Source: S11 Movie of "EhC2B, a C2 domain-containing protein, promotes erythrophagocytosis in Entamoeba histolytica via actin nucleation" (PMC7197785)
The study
The authors ask what EhC2B binds and what it does in the amoeba, using binding assays, imaging of living and fixed amoebae, and tests with purified actin.

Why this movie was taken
It belongs to a set of five cell-free actin assembly reactions, with buffer alone, full-length EhC2B fused to maltose-binding protein (MBP), the EhC2B C2 domain alone, mDia1 (a known actin nucleator, positive control), or MBP. This is the MBP reaction, the control for the fusion tag. There are no cells: 0.1 µM purified rabbit muscle actin monomer is mixed with 0.1 µM MBP and polymerization salts on a poly-L-lysine-coated glass-bottom dish. Actin filaments are stained with 30 nM Alexa568-phalloidin, shown in grey, and imaged by TIRF microscopy (60X objective, 1.5X zoom), which records fluorescence close to the glass. Single panel, one frame per minute; printed clock 0 to 30 min. Printed scale bar 10 µm.

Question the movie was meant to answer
Do actin filaments form in the presence of MBP alone, and if so when, how many and how do they change over 30 min?

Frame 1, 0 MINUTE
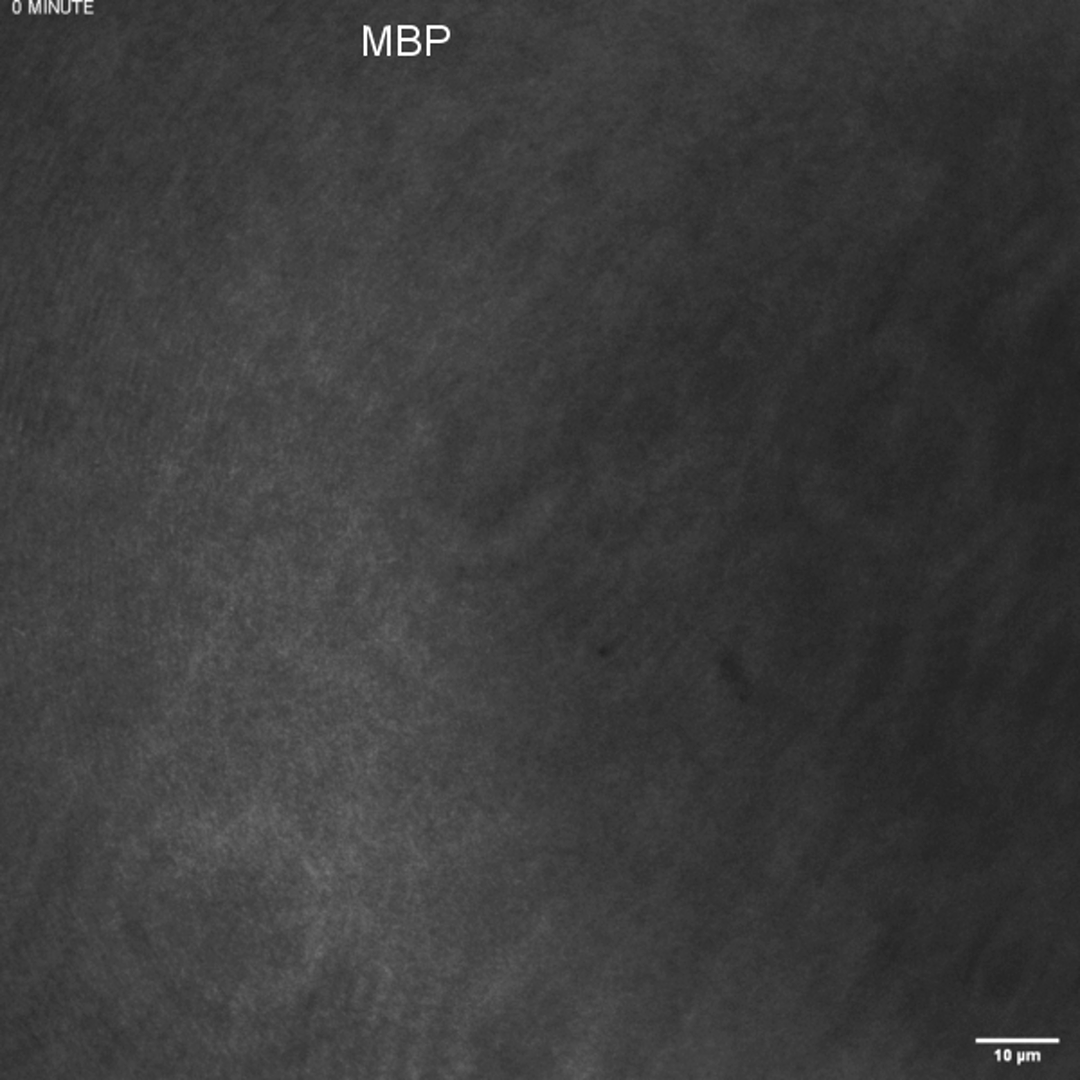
The system is purified muscle actin deciding, without any cell, whether to assemble. In polymerizing salts, ATP-actin monomers must first form a dimer and then a trimer or tetramer. These small clusters usually fall apart, so nucleation is the slow step; once a nucleus survives, monomers add to its ends, faster at the barbed end. At 0.1 µM, the actin sits near the barbed-end critical concentration known from other work and below the pointed-end one, so spontaneous assembly should be rare and slow. Phalloidin tips the balance somewhat, because it bridges neighbouring subunits and slows their loss, and it may therefore help stabilize nuclei as well as report filaments.

MBP is a bacterial sugar-binding protein with no expected actin activity. The reaction asks whether the tag alone could nucleate or stabilize filaments, which would undermine conclusions drawn from the MBP–EhC2B fusion.

At time zero the actin has formed no resolvable filaments at the glass: phalloidin gives no distinct lines or bright puncta, only a diffuse haze whose broad gradient probably reflects uneven illumination and unbound dye. Actin is therefore presumably mostly monomeric, although oligomers too small to resolve, or filaments away from the poly-L-lysine surface, would escape detection.

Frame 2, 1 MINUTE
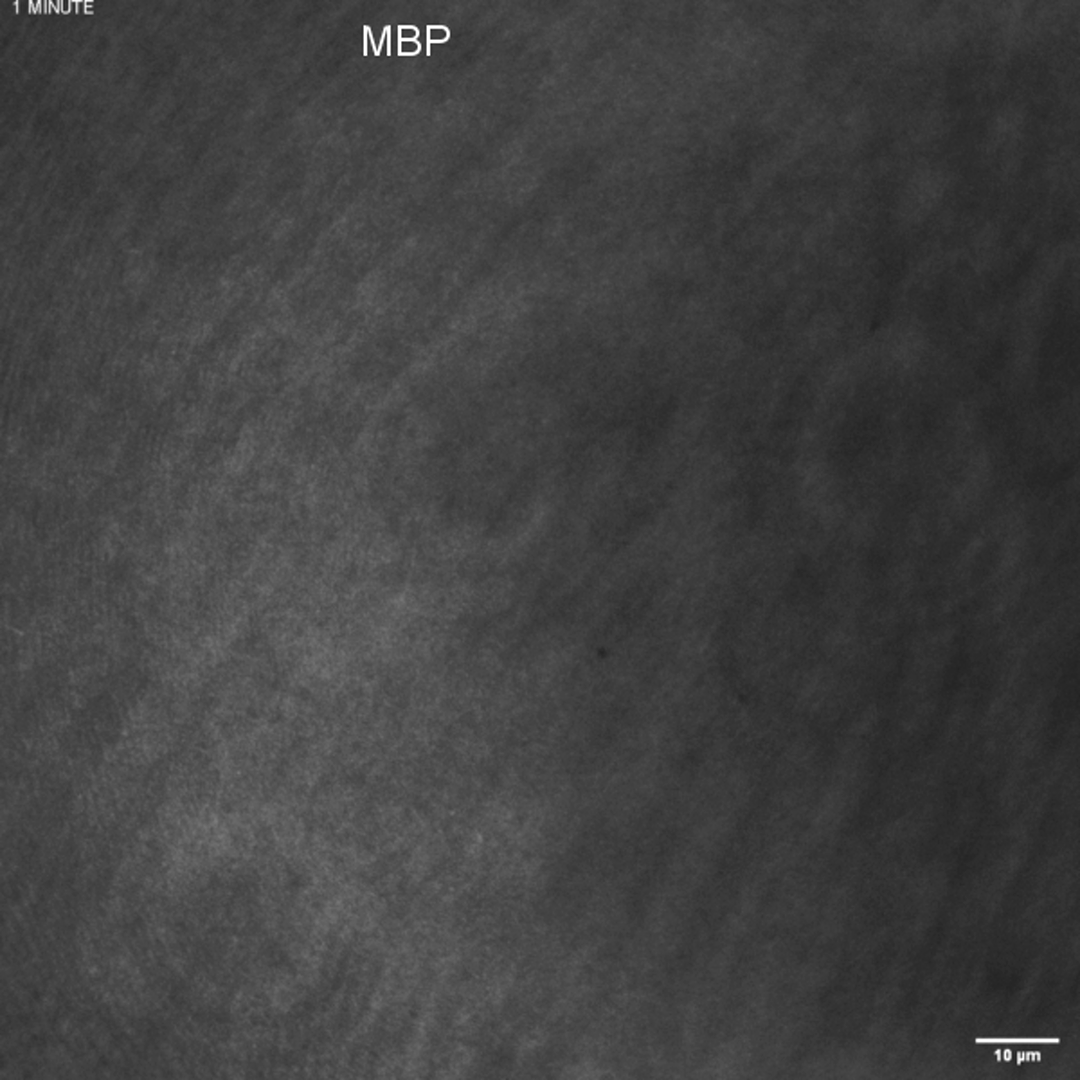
After one minute with MBP, the actin has still built no resolvable filaments at the glass: phalloidin marks no lines or persistent puncta. The slight shift in the diffuse haze has no filament shape, so it more likely reflects illumination or unbound dye than assembly.

This argues against MBP acting as a fast, strong nucleator under these conditions, but one minute is too short to exclude slow nucleation. Even if a nucleus had formed at the start, barbed-end growth measured in other work (roughly 10 subunits per second per µM) would add only about one subunit per second at 0.1 µM, before subtracting losses. That is at most about 0.2 µm in a minute, close to the resolution limit. The actin could therefore hold a few short oligomers that this frame cannot distinguish from background.

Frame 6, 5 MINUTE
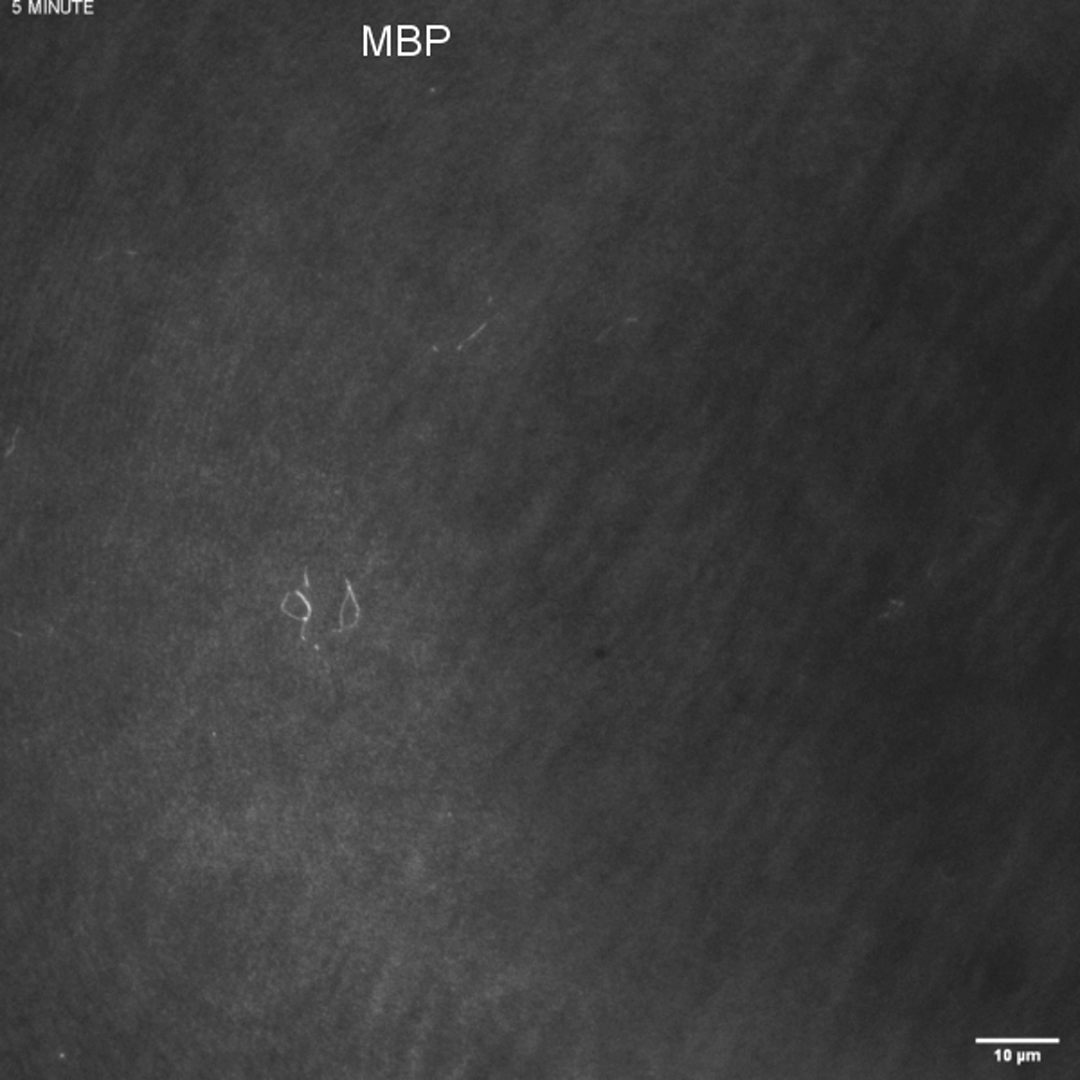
Actin filaments are now collecting at the glass in the presence of MBP, but they are few and probably arrive from solution instead of growing where we see them. At 2 min phalloidin marks only a filament about 1 µm long at the field's edge and a few spots that then persist. By 3 min it marks a looped filament about 6 µm tall and a few shorter ones. A second loop appears beside the first between 4 and 5 min, already full-sized, while the first keeps its place.

Adding subunits at 0.1 µM should give well under 1 µm by 3 min, so these filaments probably assembled or annealed out of TIRF range, or were carried over in the actin stock, and then stuck to poly-L-lysine. The positively charged coat binds acidic actin, which could trap bent filaments as tight loops. My time-zero inference that actin was mostly monomeric is therefore less secure, since filaments may already have been in solution.

MBP does not abolish filaments, but so few, with no visible burst, give no sign of strong nucleation; only the buffer reaction can show whether MBP contributes.

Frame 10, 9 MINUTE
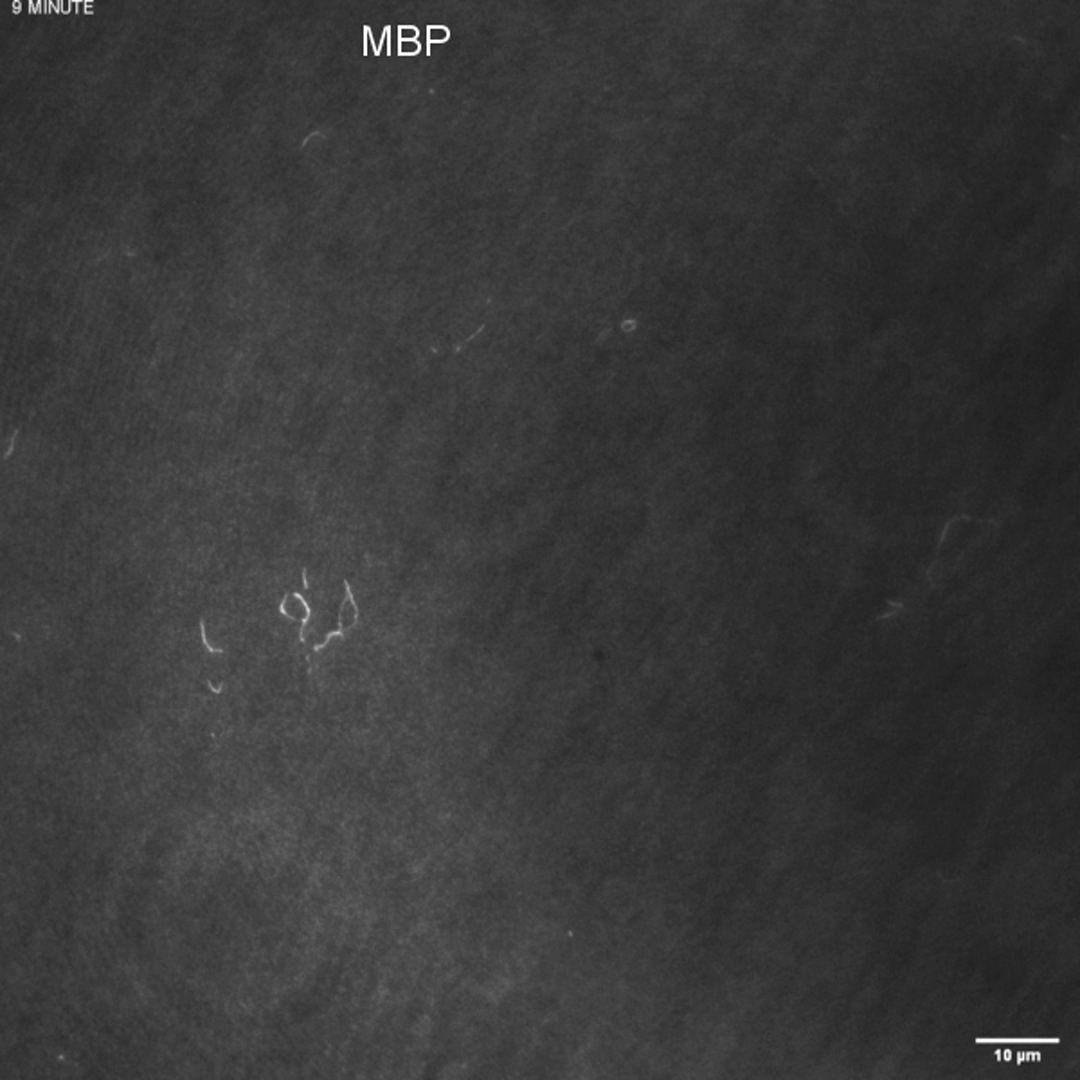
Actin filaments keep accumulating slowly at the glass, and the way they appear supports capture from solution over growth in place. Between 5 and 9 min only about five are added. A roughly 4 µm filament is there by 6 min, left of the loops, and others land later, including a short hooked one at 9 min. At 0.1 µM, monomer addition could supply at most about 0.2 µm per minute.

Partly attached polymer shows the capture best. Toward the right edge of the field, two faint pieces seen since 4 min are joined at 8–9 min when the stretch between them becomes visible, giving one bent filament over 10 µm long; its ends probably stuck first and its middle settled later. Likewise, at 9 min a segment of about 4 µm appears between the base of the first loop and a spot that had been at the glass since 2 min, probably a loose tail already held at its far end, though another filament landing or annealing is possible. The 6 min filament gains a bent foot of about 1 µm within a minute and then stops. A faint arc becomes a ring about 2 µm across by 6 min, tight for stiff actin, so adhesion probably holds the bend.

Filaments already bound otherwise barely lengthen, and there is still no burst of new ones, so MBP shows no sign of strong nucleation.

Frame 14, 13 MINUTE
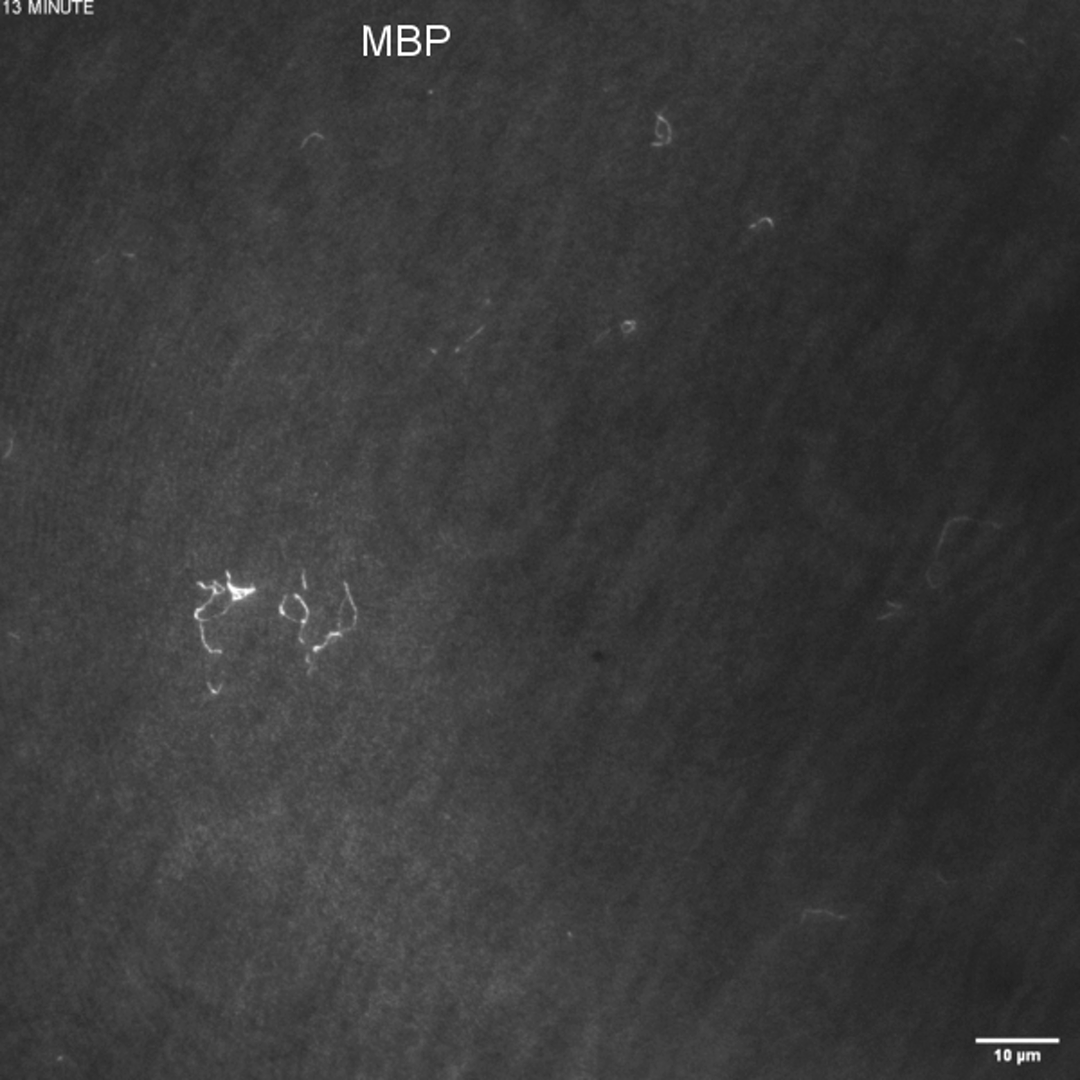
Actin continues to reach the glass mainly as ready-made polymer, now including a large clump. Little changes at 10 min; then by 11 min a tangle about 7 µm across, with a dense phalloidin-bright knot, joins the upper end of the 6 min filament. Monomer addition cannot build that in a minute. Either that filament was already the anchored end of a tangle hanging beyond TIRF range, or a separate clump landed on it.

The knot's brightness suggests several overlapping or bundled filaments. Stray poly-L-lysine could bundle actin, as polycations do in other work, and one clump is weak evidence that MBP does so.

Elsewhere, a short filament landing at 11 min becomes a small loop by 12, probably as its free part settles. A faint 5 µm filament appears at 12 min and a short curved one by 13. Arrivals remain about one per minute, while bound filaments hold their shape and barely lengthen: sparse, steady capture, without the acceleration strong nucleation would give.

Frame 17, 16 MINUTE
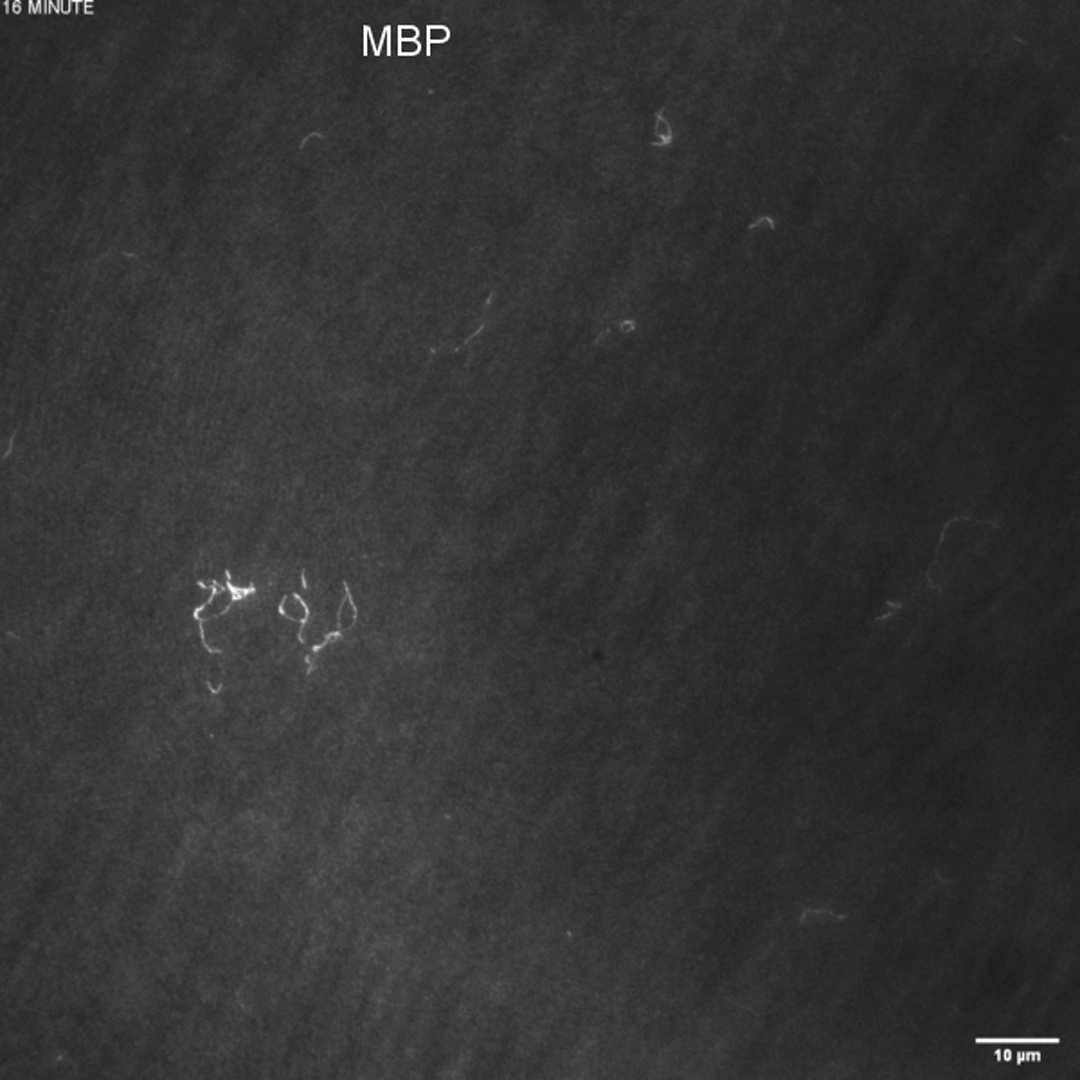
Actin's arrival at the glass has slowed. Between 13 and 16 min no clearly new filament lands, so the earlier rate of about one per minute was not sustained. The main change is in polymer already partly attached. Near the field's upper middle, a phalloidin-marked spot beyond the end of the short straight filament stretches into a line of about 1.5 µm between 14 and 15 min. Monomer addition at 0.1 µM is far too slow for this, so the spot was probably the anchored end of a filament whose adjoining part has now settled onto poly-L-lysine. A gap of about 2 µm still separates it from the straight filament at 16 min, so the two may be separate filaments, or one filament whose middle remains beyond TIRF range.

The loops and tangle keep their outlines, with no branching or steady elongation, as expected if adhesion immobilizes the polymer and phalloidin slows subunit loss. The pause fits a small pool of preformed filaments running low, though three minutes of rare events cannot show that. MBP still triggers no burst of assembly.

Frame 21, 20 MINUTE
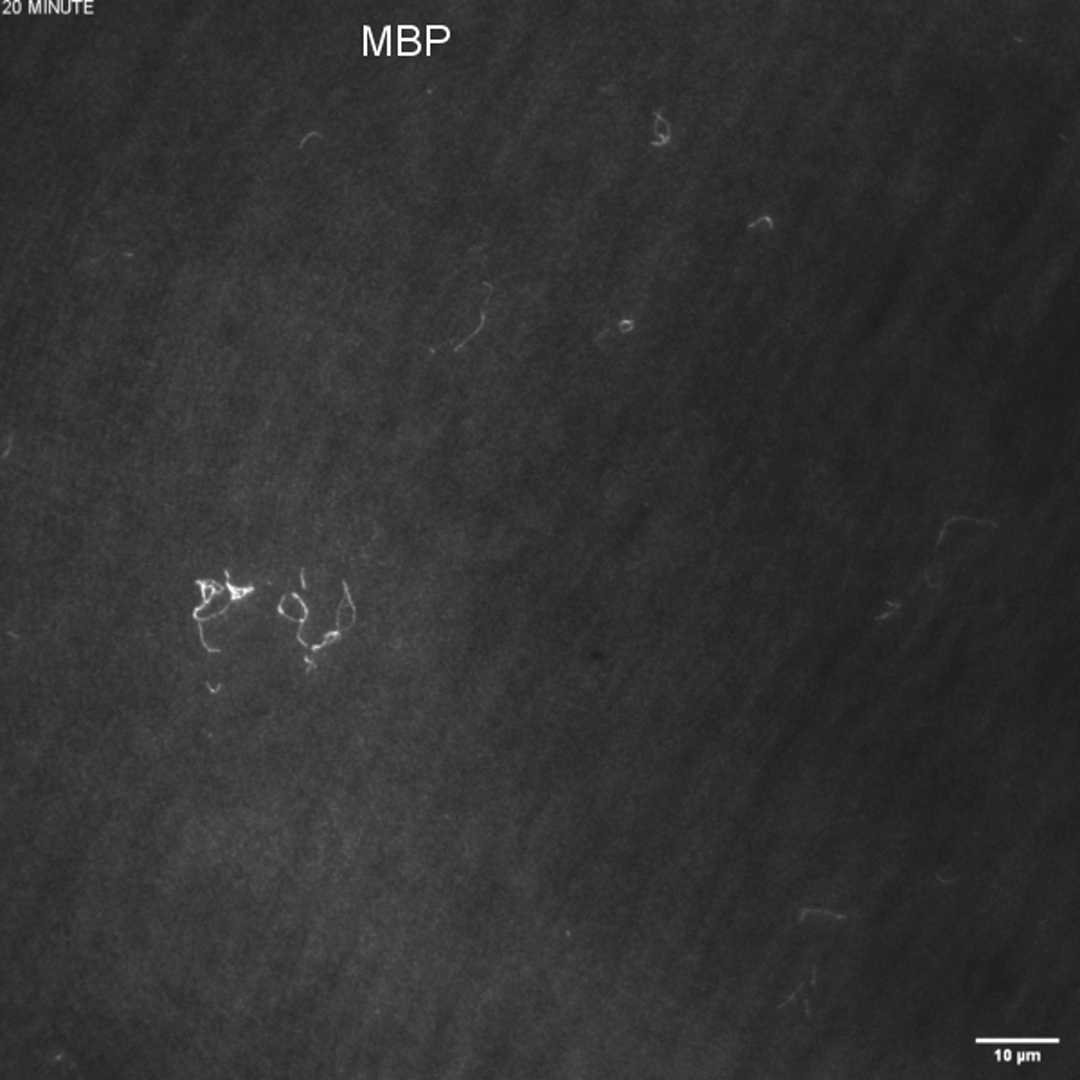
Actin capture at the glass continues, but only occasionally. After no clear arrival at 17 min, a faint forked structure about 5 µm across appears near the lower right by 18 min, already full-sized, and then barely changes. With no Arp2/3 complex added, the fork is more likely two crossing or overlapping filaments than a true branch. This arrival weakens my suggestion that the pool of preformed filaments was running out.

Polymer already at the surface is still settling. By 17 min the second loop's tail reaches the end of the segment beneath the first loop, linking the pair. By 19 min the left side of the tangle closes into a phalloidin-bright loop a few µm across, probably as a loose strand folded onto its neighbours and stuck. In the upper middle, the far piece gains a curved tip between 17 and 18 min. At 20 min a bright stretch of about 2 µm fills the gap, so straight filament and far piece now form one continuous curve. That supports a slack middle coming down onto the glass, although a short filament landing across the gap would look the same.

Most other filaments hold their shape without lengthening; slight dimming of some could be bleaching. MBP still shows no sign of strong nucleation.

